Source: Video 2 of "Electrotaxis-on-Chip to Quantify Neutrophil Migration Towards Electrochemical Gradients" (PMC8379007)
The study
The authors built a microfluidic chip with embedded electrodes, in which a central cell-loading chamber is joined by 10 x 10 µm migration channels to four side reservoirs. They use it to test how neutrophil-like dHL60 cells (human HL60 leukaemia cells differentiated with DMSO) respond to DC electric fields, alone or with a chemoattractant (LTB4 or fMLP).

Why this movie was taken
It belongs to the electric-field experiments and concerns the anode. The printed label reads "Electric field [600 mV], Negative Control", whereas the supplement gives -200 mV, so the voltage is unsure. No chemoattractant is mentioned. Channels were coated with fibronectin. Bright-field, 10x objective, no fluorescent marker, one panel. The printed arrow points from Anode (+), below, to Cathode (-), above. The frames do not label which side is the loading chamber. Images were taken every 6 min; the printed clock runs from 0.001 to 5.001 h, although the supplement says 8 h. Scale bar 100 µm.

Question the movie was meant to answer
What do dHL60 cells do at and in the migration channels on the anode side while the field is applied?

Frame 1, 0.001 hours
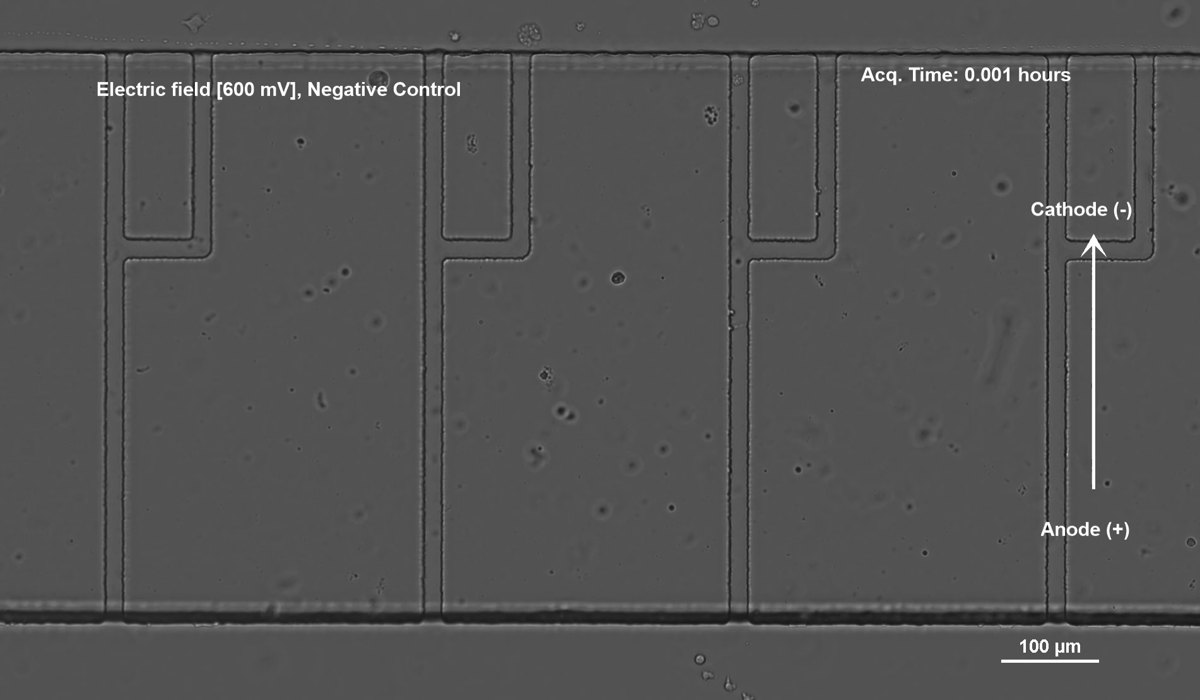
The cells here are dHL60, a human leukaemia line differentiated into neutrophil-like cells. From other work, such cells crawl by polarising: Rac and Arp2/3 drive actin assembly at the front, while RhoA and myosin II contract the rear. In a narrow channel, the walls confine this machinery to one axis, and fibronectin offers integrins a foothold, so a cell's main choices are to enter, advance, stall or reverse. Each straight channel here also has a side branch near its cathode-side end, which gives a passing cell a choice of route.

The experiment asks whether a DC field alone can bias that polarity. Neutrophils and dHL60 cells often move toward the cathode in other studies, probably because the field redistributes charged membrane proteins or biases signalling such as PI3K, though the sensor is unsettled. With no chemoattractant mentioned, any bias would have to be separated from spontaneous crawling and passive flow.

At the start, a rounded granular body already sits in the third channel, about 30 µm from its cathode-side mouth; it may be a resting or dead cell, or debris. No other cell is clear in the four channels. A few cells lie in the chambers at both ends. Some are rounded, but a small group on the anode side has irregular outlines and one cathode-side cell is angular and spread, which suggests adhesion. The specks between channels lie outside the migration path and are not evidence of migrating cells. A single frame cannot show motility or direction.

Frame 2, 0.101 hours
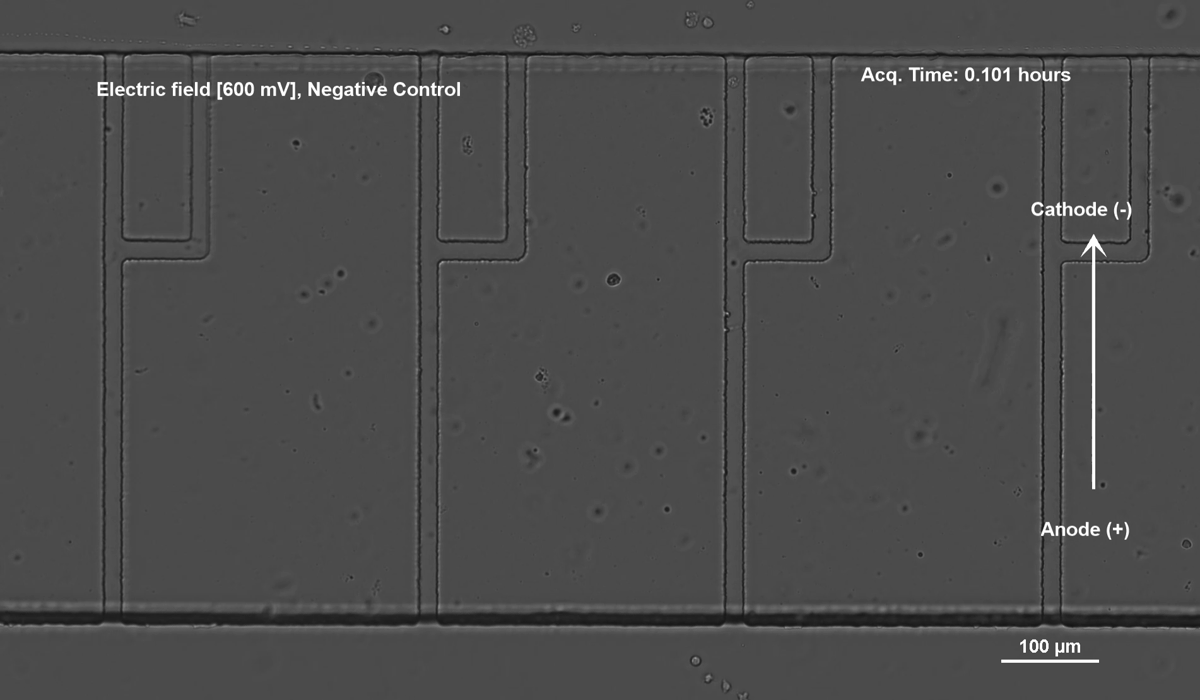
At least one dHL60 cell is remodelling its cytoskeleton, but none has committed to a channel. The spread cell in the cathode-side chamber has exchanged its four-cornered outline for a narrower, lengthened one within 6 min, while its position has barely changed. Its body is therefore alive and deforming, probably as actin-driven protrusions extend on one axis and myosin II retracts the others. A small cell near the second channel's cathode-side mouth may also have shifted by several micrometres, away from the opening; one interval cannot separate crawling from being nudged by flow.

The rounded cells on the anode side, and most others, stay put once the few-micrometre drift of the whole field is discounted. Apart from the unmoved body in the third, the channels remain without a clear cell. The field has so far produced no visible common direction of movement, though 6 min is short: rounded cells may still need to adhere and polarise before any bias could show.

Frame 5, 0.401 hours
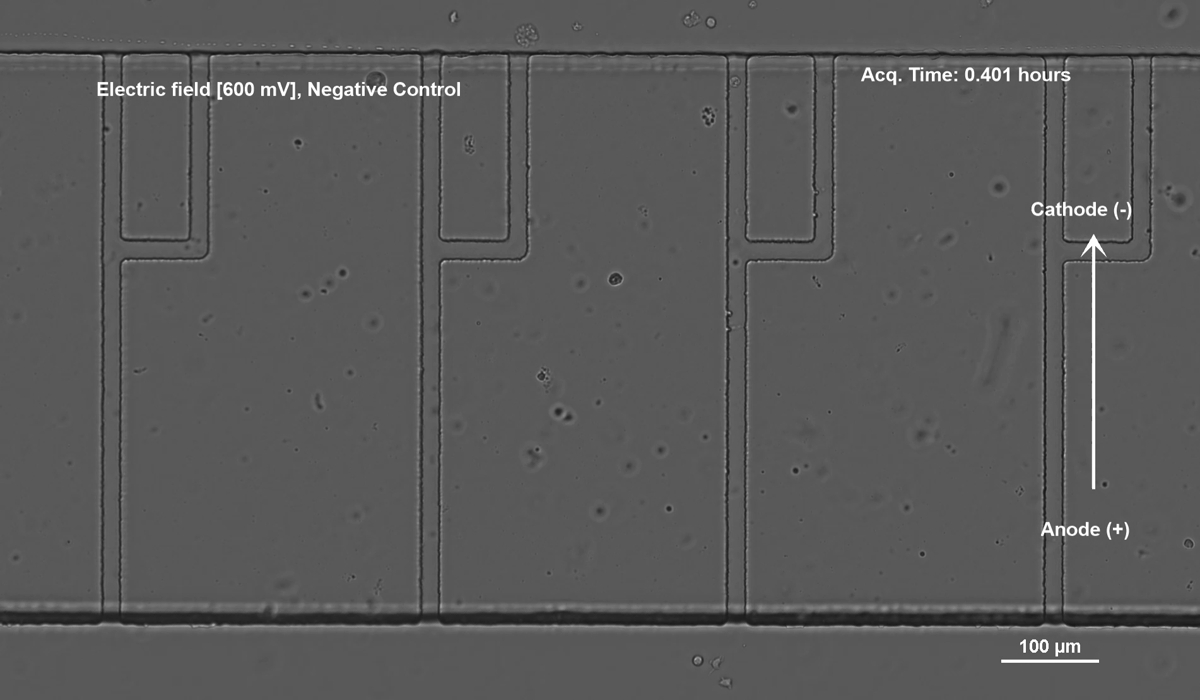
A few dHL60 cells now appear to be crawling, though not through the channels. In the cathode-side chamber, the cell that had lengthened moves away from the channels over successive frames and has left view by 0.401 h. The small cell by the second channel's mouth also shifts roughly 10-15 µm farther from the opening and now looks angular, strengthening the earlier hint of displacement. Rounded neighbours stay put, which argues against bulk flow, so these cells have probably adhered and coupled actin protrusion to rear contraction.

On the anode side, a small irregular cell beside the stationary rounded one works about 15 µm toward the channels, its neighbour stays almost in place, and a third, at the edge of view, slips out on the far side. Three of the shifts are therefore roughly cathodeward and one probably anodeward, too few to separate a field bias from random crawling.

Nothing new occupies any of the four channels. Motility has therefore appeared before any channel entry, and only in a minority of cells.

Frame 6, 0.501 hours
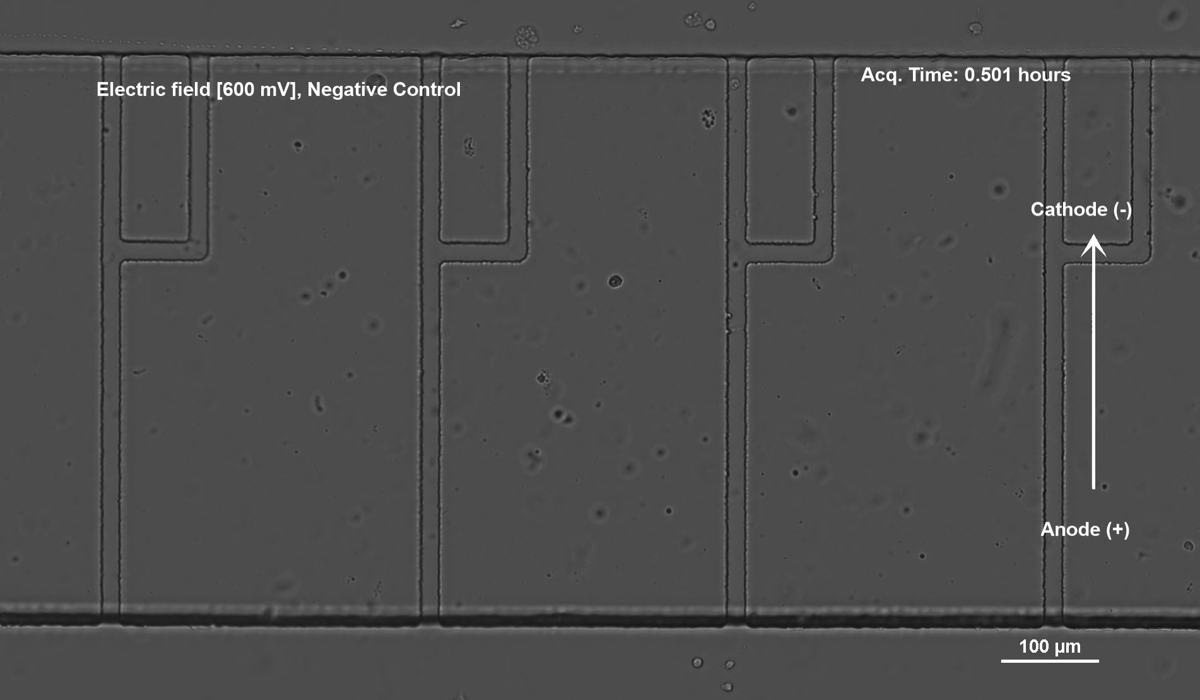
The crawling dHL60 cells are not keeping to one direction, which weakens the earlier hint of cathodeward movement. In the cathode-side chamber, a cell barely in view at 0.401 h now lies fully in view, roughly 20-25 µm closer to the channels. If it is the same cell, it moved anodeward at about 4 µm/min, a plausible crawling speed for neutrophil-like cells. The small cell near the second channel has lengthened and edged a few micrometres back toward its mouth, while rounded neighbours merely follow the field's slight drift, again arguing against bulk flow.

On the anode side, the two small irregular cells look rounder, and one has probably shifted about 13 µm sideways, away from its stationary neighbour. They may have retracted protrusions as actin assembly waned, though weakened adhesion or a change of focus could look similar. No clear cell has entered a channel, so this still looks like spontaneous, intermittent motility rather than field-guided migration.

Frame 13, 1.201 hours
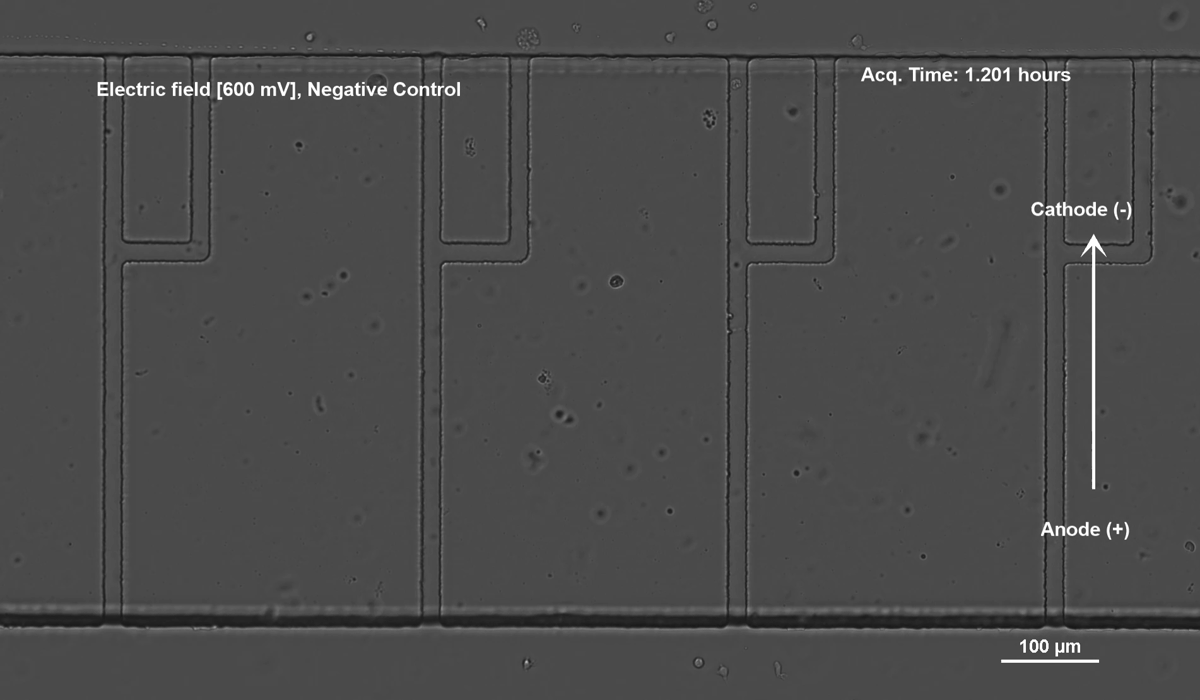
The dHL60 cells now explore both chambers over longer distances and reach the channel walls, but none commits to a channel, so 1.2 h of the applied field has not yet produced visible directed entry. In the cathode-side chamber, the cell that came into view at 0.501 h rests between the third and fourth channels; from 0.801 h it runs about 120 µm along the chamber in 24 min, flattening as it nears the wall, and ends beside the third channel's side branch. That is about 5 µm/min, mostly across the field, as expected of a cell that has polarised and is skirting a wall. Two other cells come in from the far edge and crawl anodeward to the wall. The small cell near the second channel's mouth makes a net 20-25 µm along the chamber with pauses.

On the anode side, the stationary rounded cell persists. One of its neighbours stays close by; the other crawls sideways almost to the channel wall, then turns back and ends thin and bent. A further cell crawls in from the edge of view and ends nearer the second channel. Such shapes fit shifting actin protrusion and myosin contraction. With headings cathodeward, anodeward and sideways, random crawling remains the simplest reading.

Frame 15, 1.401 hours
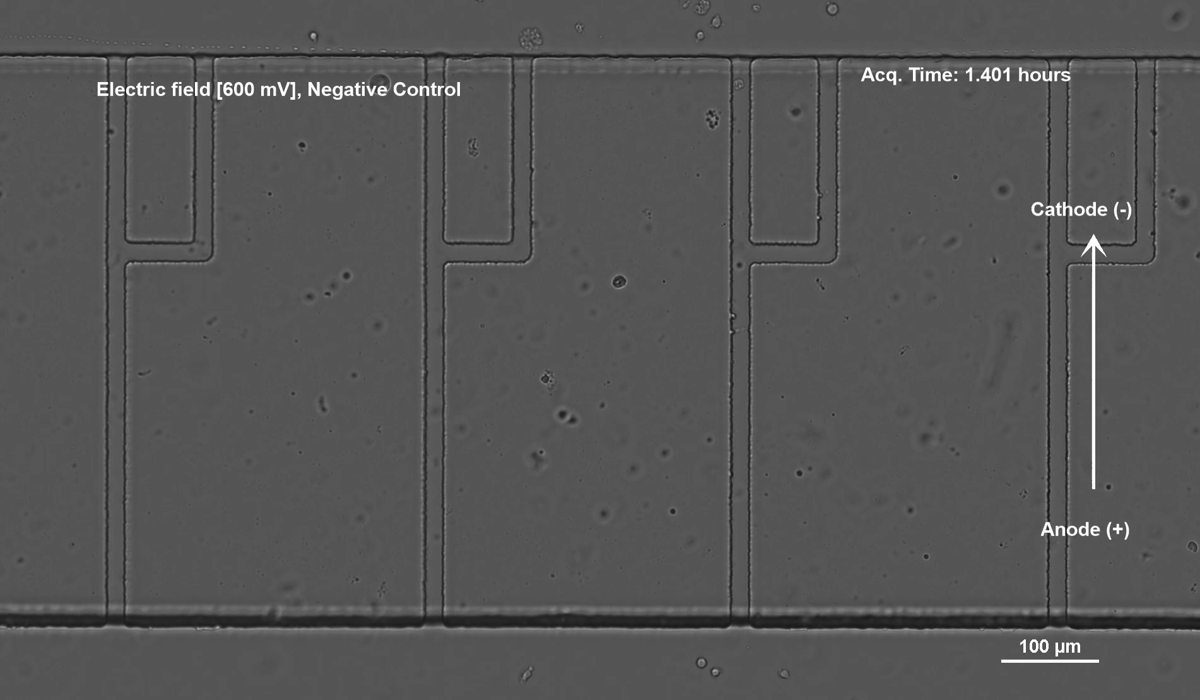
The dHL60 cells keep switching between crawling and resting, and still none clearly enters a channel. In the cathode-side chamber, a cell by the wall runs about 30 µm along it in the first 6 min, toward a small group of cells, then pauses. The cell beside the third channel's side branch turns cathodeward, moving nearly 30 µm off the wall in the first 6 min and about 10 µm in the next, when it rounds up. Those bursts (roughly 5 µm/min) fit amoeboid crawling, where short-lived actin fronts form and collapse. The small cell long seen near the second channel lengthens and is then gone from its place.

On the anode side, the cell nearer the second channel lengthens and shifts about 10-12 µm away from the channels, probably by polarising, while the long-stationary cell remains in place. The thin, bent cell goes about 15 µm sideways, comes back and looks rounded, perhaps after retracting. Headings are cathodeward, anodeward and sideways, so the field still imposes no visible shared direction.

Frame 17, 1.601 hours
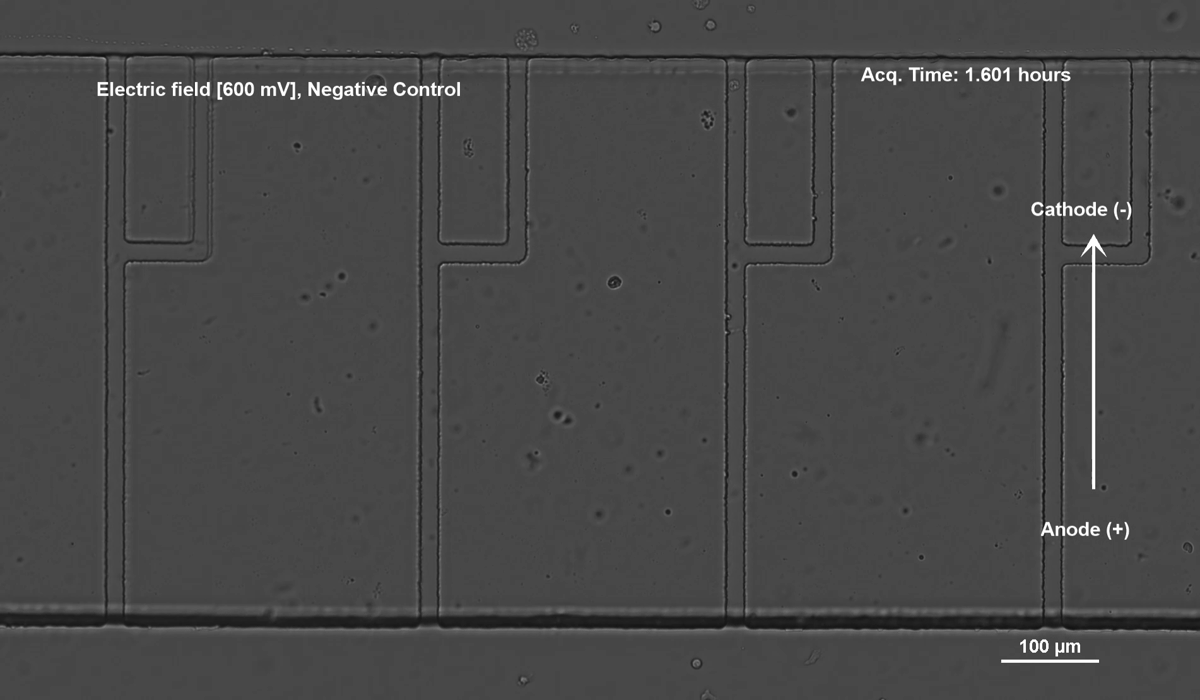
The dHL60 cells still crawl in bursts inside the chambers, but no clear cell enters a channel. In the cathode-side chamber, one cell first moves about 12 µm to the wall, then appears to run roughly 35-40 µm along it toward the first channel's side-branch mouth. Contact with the wall probably steers its actin front sideways, which would bring a cell to an opening without any field guidance. Near the third channel, a cell leaves its group and travels sideways, by about 25-30 µm in 6 min if the nearest match is right, then slows to half that, while a neighbour holds its place.

On the anode side, the elongated cell rounds up, consistent with retracted protrusions, while the long-stationary cell stays put. The cell beside it crawls about 25 µm away from the channels to the edge of view, and another goes about 35 µm sideways and toward them. Opposite moves by cells in the same chamber argue against a shared pull of the field.

The side branch's walls look doubled for this frame, which is an imaging effect and not a cell entering.

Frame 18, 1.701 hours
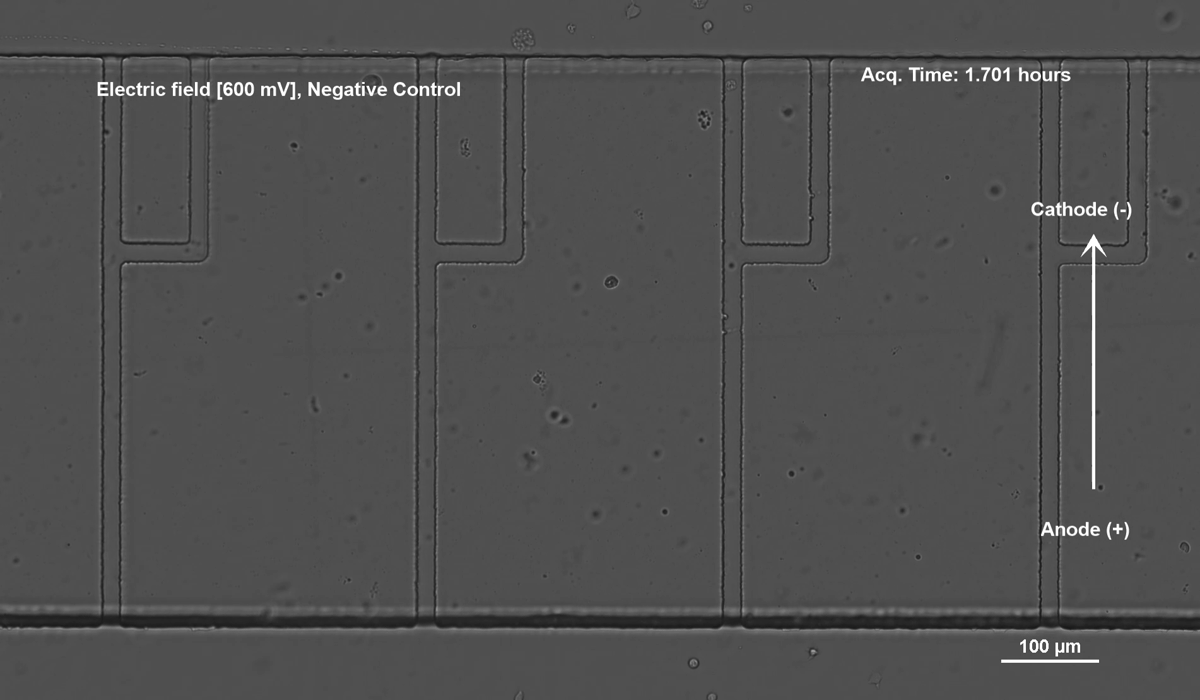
A dHL60 cell has followed the cathode-side wall almost to the first side branch, but none is clearly inside a channel after 1.7 h. The wall-running cell now lies flattened against the wall about 20 µm from the branch's mouth, after roughly 40 µm more in 6 min (about 7 µm/min). Its close contact with the wall suggests that adhesion along the edge is guiding its front, which carries it across the field toward an opening. The cell that had left its group continues about 25 µm farther, now away from the wall and cathodeward, at about 4 µm/min.

On the anode side, one cell moves about 15 µm away from the channels to the edge of view, while the long-stationary cell stays put. Another, beyond the third channel, rounds up almost in place, and a small irregular cell newly appears beyond it. Headings still differ, so spontaneous crawling with wall contact explains the scene without field guidance.

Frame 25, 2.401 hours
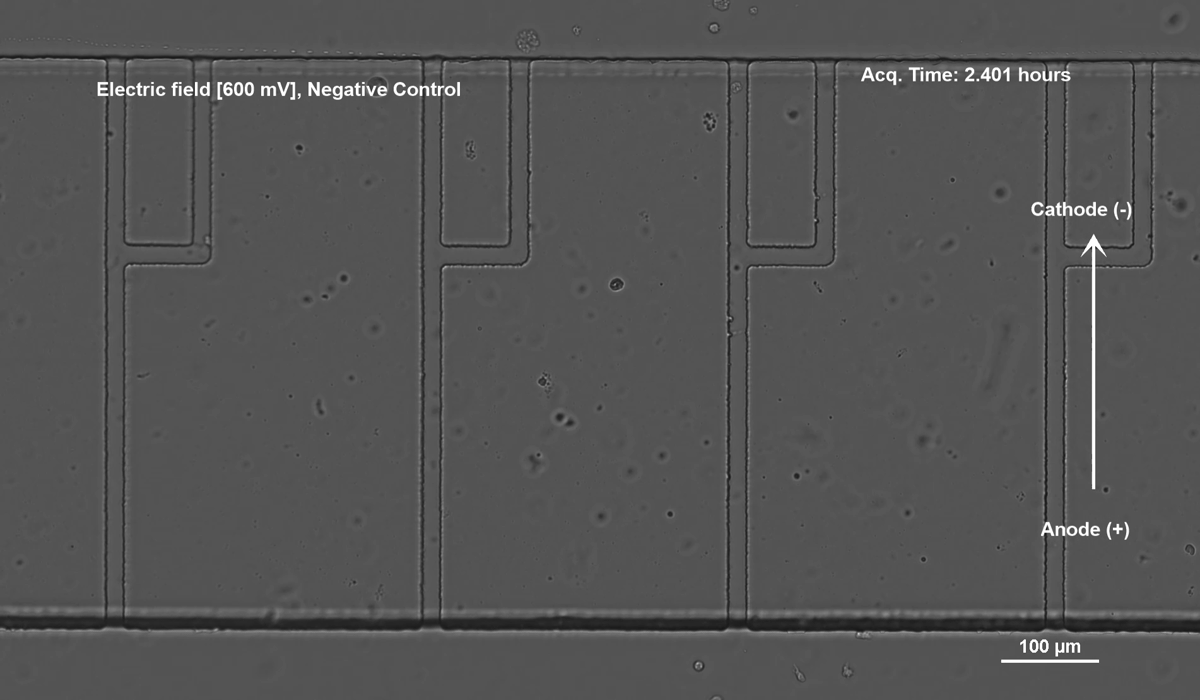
A dHL60 cell has entered a channel, the first to do so in view. The cell that had run along the cathode-side wall is in the mouth of the first side branch by 1.801 h, then travels down it and nears the bend by 2.401 h. It covers about 175 µm in 36 min, on average 5 µm/min, but only about 1-2 µm/min in the middle of the run, between 2.001 and 2.201 h. That uneven pace and its changing outline fit crawling, with the walls holding front and rear on one axis; intermittent flow in the branch is not excluded. Its heading is anodeward, so the first entry does not support simple cathodal guidance.

Elsewhere in the cathode-side chamber, a large granular body by the second side branch and two neighbours hold their places, and another cell is lost from view.

On the anode side, a cell crawls about 45 µm toward the channel wall within 12 min, flattens against it, and then keeps along it without entering. Two irregular cells lie nearby, between the third and fourth channels, and the long-stationary rounded cell persists. Nearness to the wall alone is therefore not enough for entry.

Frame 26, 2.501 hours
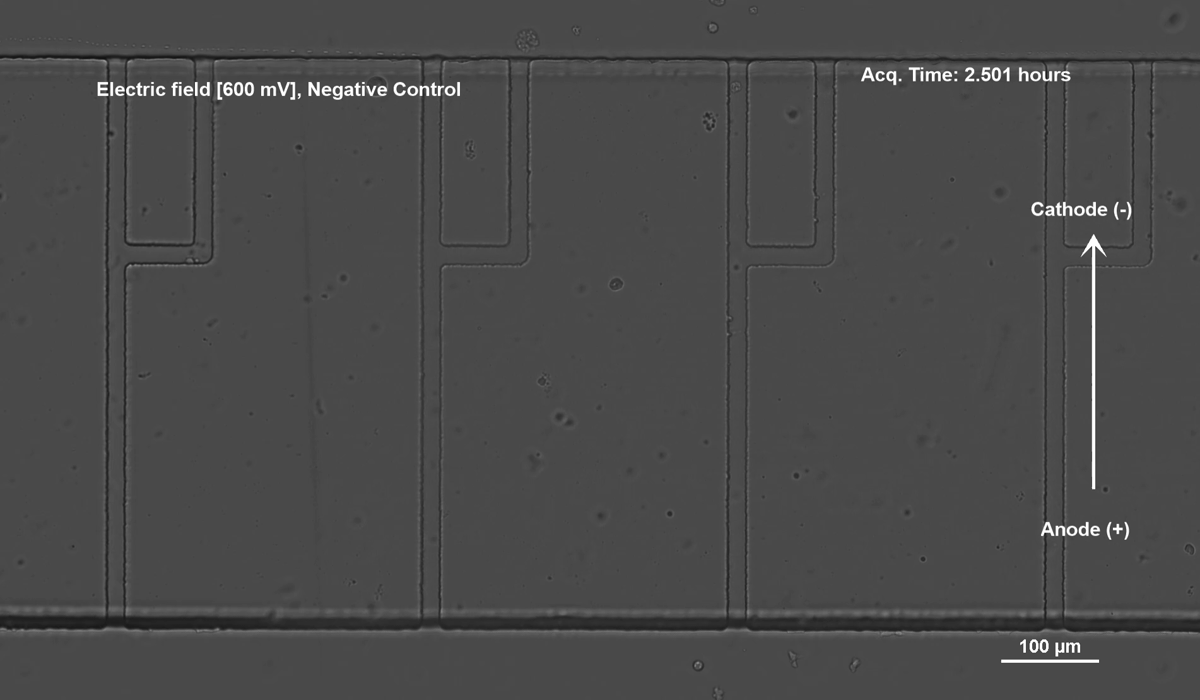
The dHL60 cell in the first side branch has rounded the bend and turned into the cross-arm, moving about 25 µm in 6 min. It now looks low and drawn out along the arm's anode-side wall, so its front has probably followed the wall around the corner. The turn takes it off the field axis, which suggests that channel geometry, more than the field, is steering it.

The dHL60 cells on the anode side keep crawling, now with a slight shift toward the channels, but none is clearly inside one. Between the third and fourth channels, the two irregular cells have changed outline; if identities hold, one moved about 15-20 µm, mostly toward the channel wall, and the other about 10 µm diagonally toward it. Those net speeds, about 2-3 µm/min, fit slow amoeboid crawling. The small cell that lay against the wall has probably run along it, now thinly flattened. The long-stationary rounded cell stays put, as do the granular body and its neighbours on the cathode side, arguing against bulk flow.

